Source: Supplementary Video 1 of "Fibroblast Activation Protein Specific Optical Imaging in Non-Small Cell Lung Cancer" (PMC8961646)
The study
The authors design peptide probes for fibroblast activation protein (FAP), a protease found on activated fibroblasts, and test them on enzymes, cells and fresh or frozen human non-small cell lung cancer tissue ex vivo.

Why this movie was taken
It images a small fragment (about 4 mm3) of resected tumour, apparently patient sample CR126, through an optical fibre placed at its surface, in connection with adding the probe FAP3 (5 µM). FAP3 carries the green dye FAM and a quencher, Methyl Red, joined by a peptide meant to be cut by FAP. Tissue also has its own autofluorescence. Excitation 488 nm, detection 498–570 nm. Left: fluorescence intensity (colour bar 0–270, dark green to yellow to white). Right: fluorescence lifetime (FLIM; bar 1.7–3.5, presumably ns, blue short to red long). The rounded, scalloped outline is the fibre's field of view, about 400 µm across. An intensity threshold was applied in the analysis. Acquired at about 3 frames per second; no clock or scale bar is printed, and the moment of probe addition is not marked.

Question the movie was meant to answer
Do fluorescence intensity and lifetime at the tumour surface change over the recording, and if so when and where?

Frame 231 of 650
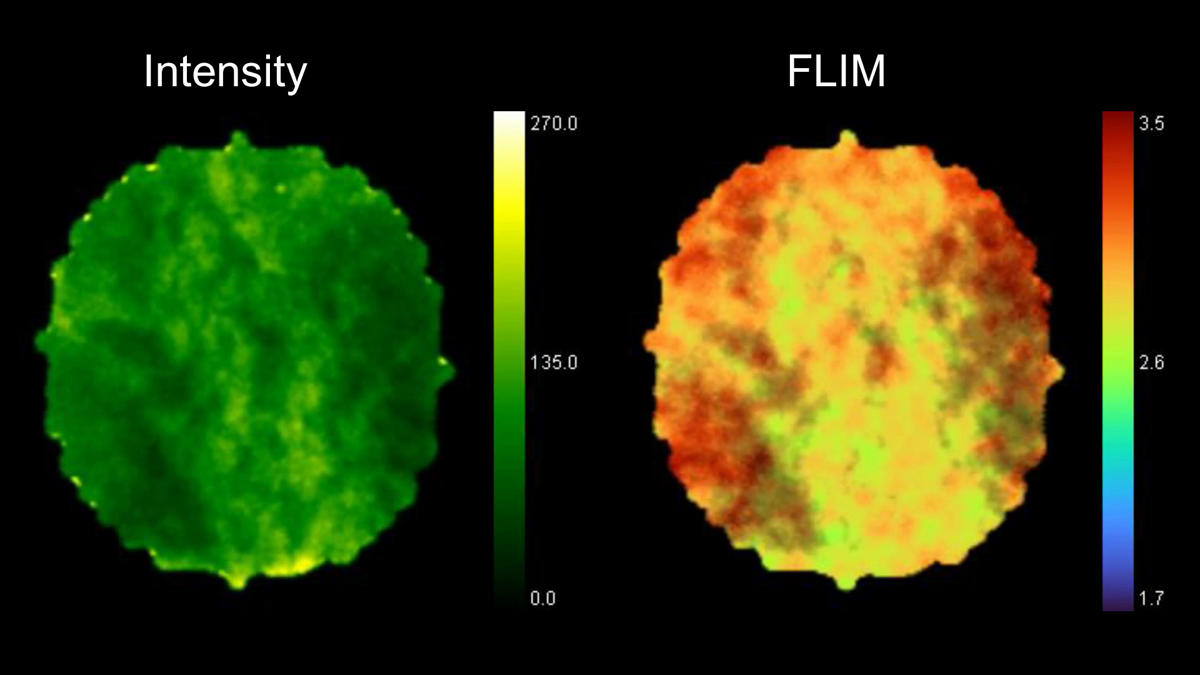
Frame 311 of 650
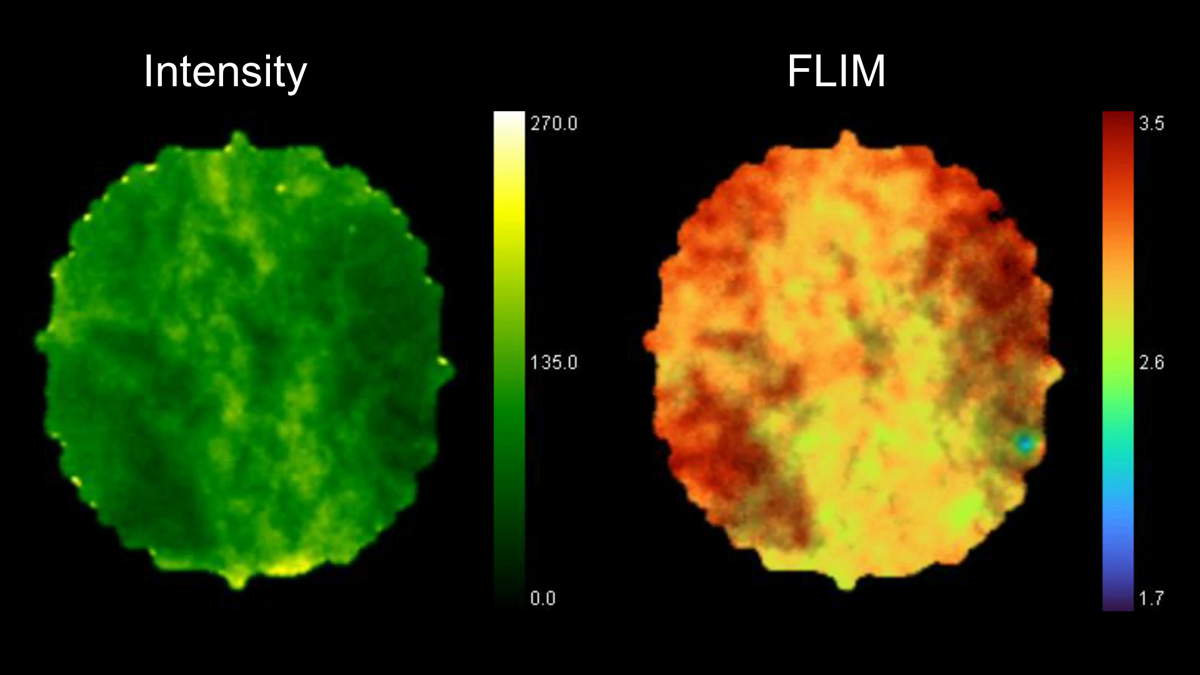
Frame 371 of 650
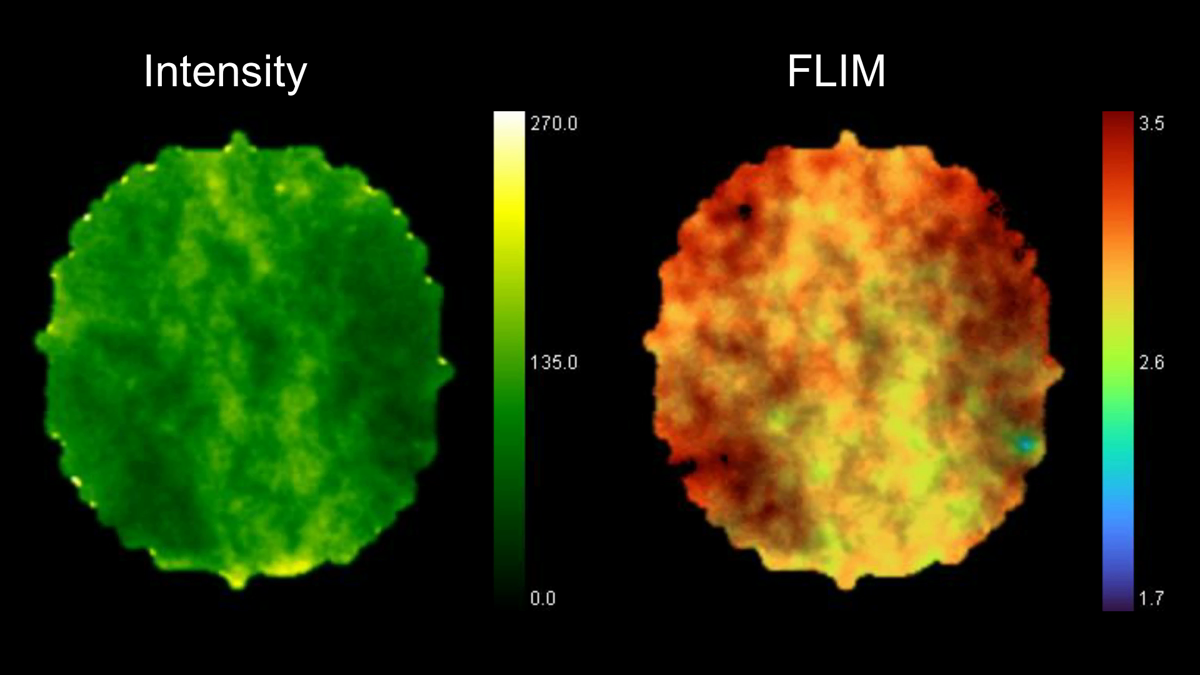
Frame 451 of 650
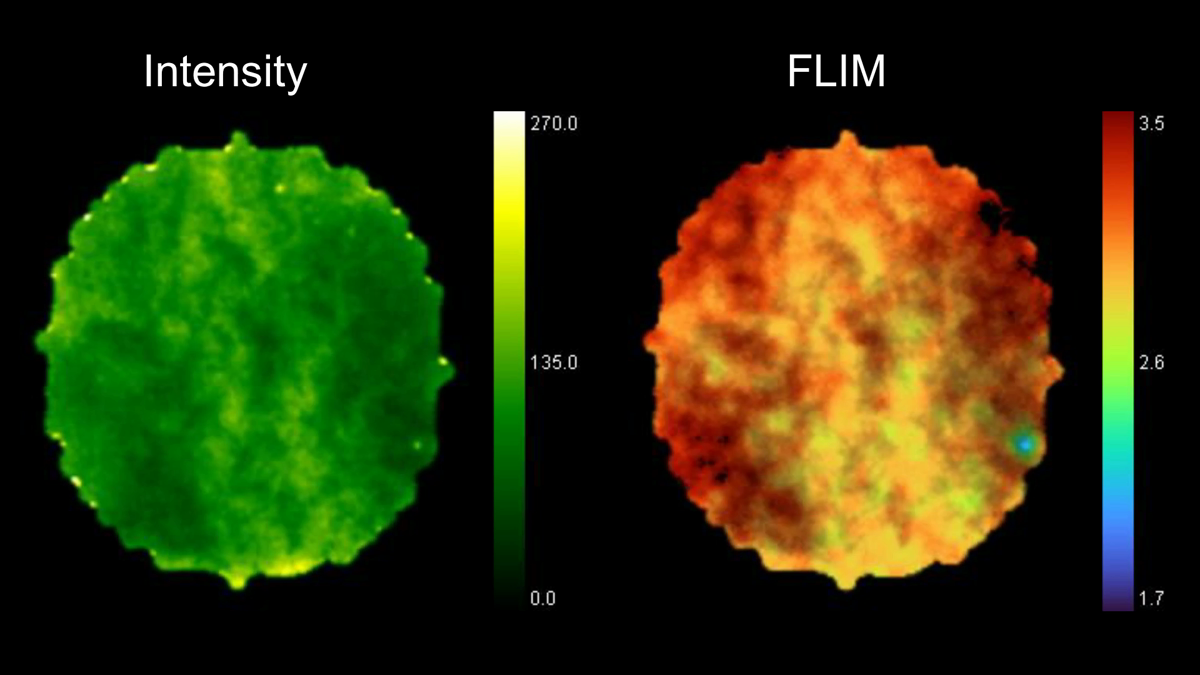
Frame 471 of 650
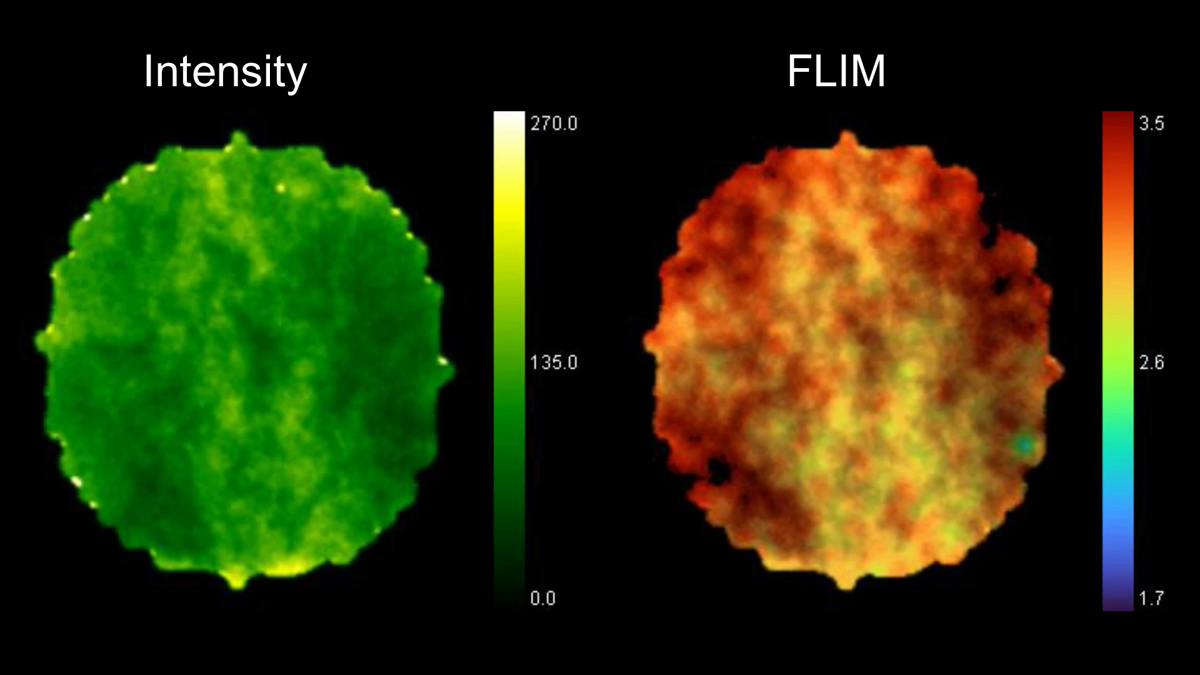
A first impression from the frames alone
The light gained after the tissue settles carries a long lifetime, close to that expected of free FAM. Seen: with the tissue nearly still, mean emission rises by about a fifth and typical lifetime goes from about 2.8 (frame 151) to 3.1 (frame 641); the upper flanks reach about 3.4. Inference: where both signals rise, the added component must have a lifetime of roughly 4 (3.8-4.7 by region), assuming lifetimes average by light collected. Established: free FAM is near 4 ns, and the quencher in intact FAP3 should shorten it. Bleaching cannot add light, and a simple gain in tissue contact should not lengthen lifetime. This is what cleavage by FAP or another protease would give, but free dye already in the solution would look the same. The movie has no inhibitor or probe-free control.

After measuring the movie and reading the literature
Added light on tumour lasts longer, as expected
In one recording of one tumour fragment, the extra green light that appears after the tissue settles decays much more slowly than the light already there, as expected if the dye is being cut free, which is what the paper itself reports, but this movie alone cannot show what cut it.

FAP3 holds its green dye FAM next to a quencher. When a protease cuts the peptide, the dye should brighten and its emission last longer. Does the light gained late in this movie have that long lifetime?

First, what cannot be tested. This is one movie of one fragment, with no inhibitor, uncleavable-probe or vehicle recording and no raw decays. The cause is therefore inferred.

The rise itself is real. After the tissue settles, mean intensity goes from 92 to 113 and median lifetime from 2.83 to 3.14. Lifetime rises in 12 of 12 registered tiles and intensity in 11 of 12; lifetime climbs in 46 of 49 steps between distinct images. The upper flanks change most and the bright lower-right ridge least. Late black spots are not dim, so they are probably clipped at the top of the scale.

If lifetimes average by light collected, the gained light comes out at 4.6-4.7. That is long, but not a clean match to free FAM: 6 of 12 tiles fall within 3.6-4.8 and 5 lie above. Values above 4 suggest that some shorter-lived light fades. A 10% fade would give 4.05, but the fade is not measured. The expected 4 ns is general knowledge, and one paper reports 7.4 ns at pH 10.

The strongest evidence is internal. Measured identically, light added in early images is 2.55-3.25 in 44 of 44 tile measurements, while late added light is 4.12-5.20 in 9 of 9 brightening tiles. The method can return short values, and the late light differs from what first arrived. This weakens the free-dye rival but does not exclude it, since the early haze is not proven to be the final probe mixture.

Cleavage is the best explanation, at about 65%. The paper's control supports it at 40 minutes. However, in Fig. 5B the inhibitor arm also lengthens at 10 minutes, above FAP3 alone, before falling. Early lengthening may thus have another cause, such as binding or uptake. Talabostat is also non-selective, so FAP is not singled out here.

The paper already reports the joint rise, attributes it to FAP, and cites this movie for lifetime changing ahead of intensity; I see a modest lead. Its per-sample curves, S7, could not be displayed. The nearest other paper opened shows lifetime lengthening on MMP cleavage in vitro. Left as new are the added-light estimate, its regional pattern and the early contrast. The finding is sound but expected.

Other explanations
1. Free dye already in the solution reaching the surface: about 12%. Against: early haze-like added light is 2.55-3.25 in 44 of 44 tile measurements. Not excluded, since that haze is not proven to be the final probe mixture.
2. Intact probe accumulating or unquenched by binding tissue or serum, without cutting: about 13%. For: the inhibitor arm of Fig. 5B rises at 10 min. Against: it returns by 40 min.
3. Fading of short-lived tissue light: likely contributor, as sole cause <3%. It cannot add 20 units of light, but explains estimates above 4.
4. Contact, drift or refocus: about 4%. Shifts are up to about 4 sampled pixels (about 12 um, scale inferred) and the rise survives registration; gain alone cannot raise the dim flank from 2.90 to 3.26.
5. Threshold, clipping or display artefact: about 3%. Intensity rises in its own panel, and holes are bright.
6. A protease other than FAP (a form of the best explanation): not separable here. The paper tests PREP, DPP-IV, MMPs and neutrophil lysate in vitro.

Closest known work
PMC8961646 (source, opened): nearest. Same probe, tissue, joint rise and cleavage reading. Left as new: only the added-light estimate, its regional pattern, and its contrast with early light.
PMC4481940 (opened, passages): MMP-2/9 activatable lifetime agent; cleavage restores intensity and lengthens lifetime from 30 to 94 ns in vitro. Same principle; different dye, enzyme and sample.
PMC6363193 (opened, passages): fibre lifetime endomicroscope with fluorescein-labelled beads; no cleavable probe in the passages read.
PMC13155838 (opened, passages): lung autofluorescence unmixing by fibre; average lifetime hides component shifts.
PMC12783449 (opened, passages): FAM 7.4 ns in pH 10 borate, at odds with the usual value near 4.
PMC10938104: tried, not in the open collection.

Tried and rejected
Regression on the early map gave 72% remaining tissue and 3.6 for the haze, but simulations showed it is biased low for both, so it is not evidence of fade. Simulated RLD mixing was model dependent: a true 4.0 read 3.6-3.9, so bias does not explain values above 4. File frame rate rejected as a clock. Holes as dim thresholded tissue rejected. S6/S7 could not be displayed. Six searches returned no closer tissue case.

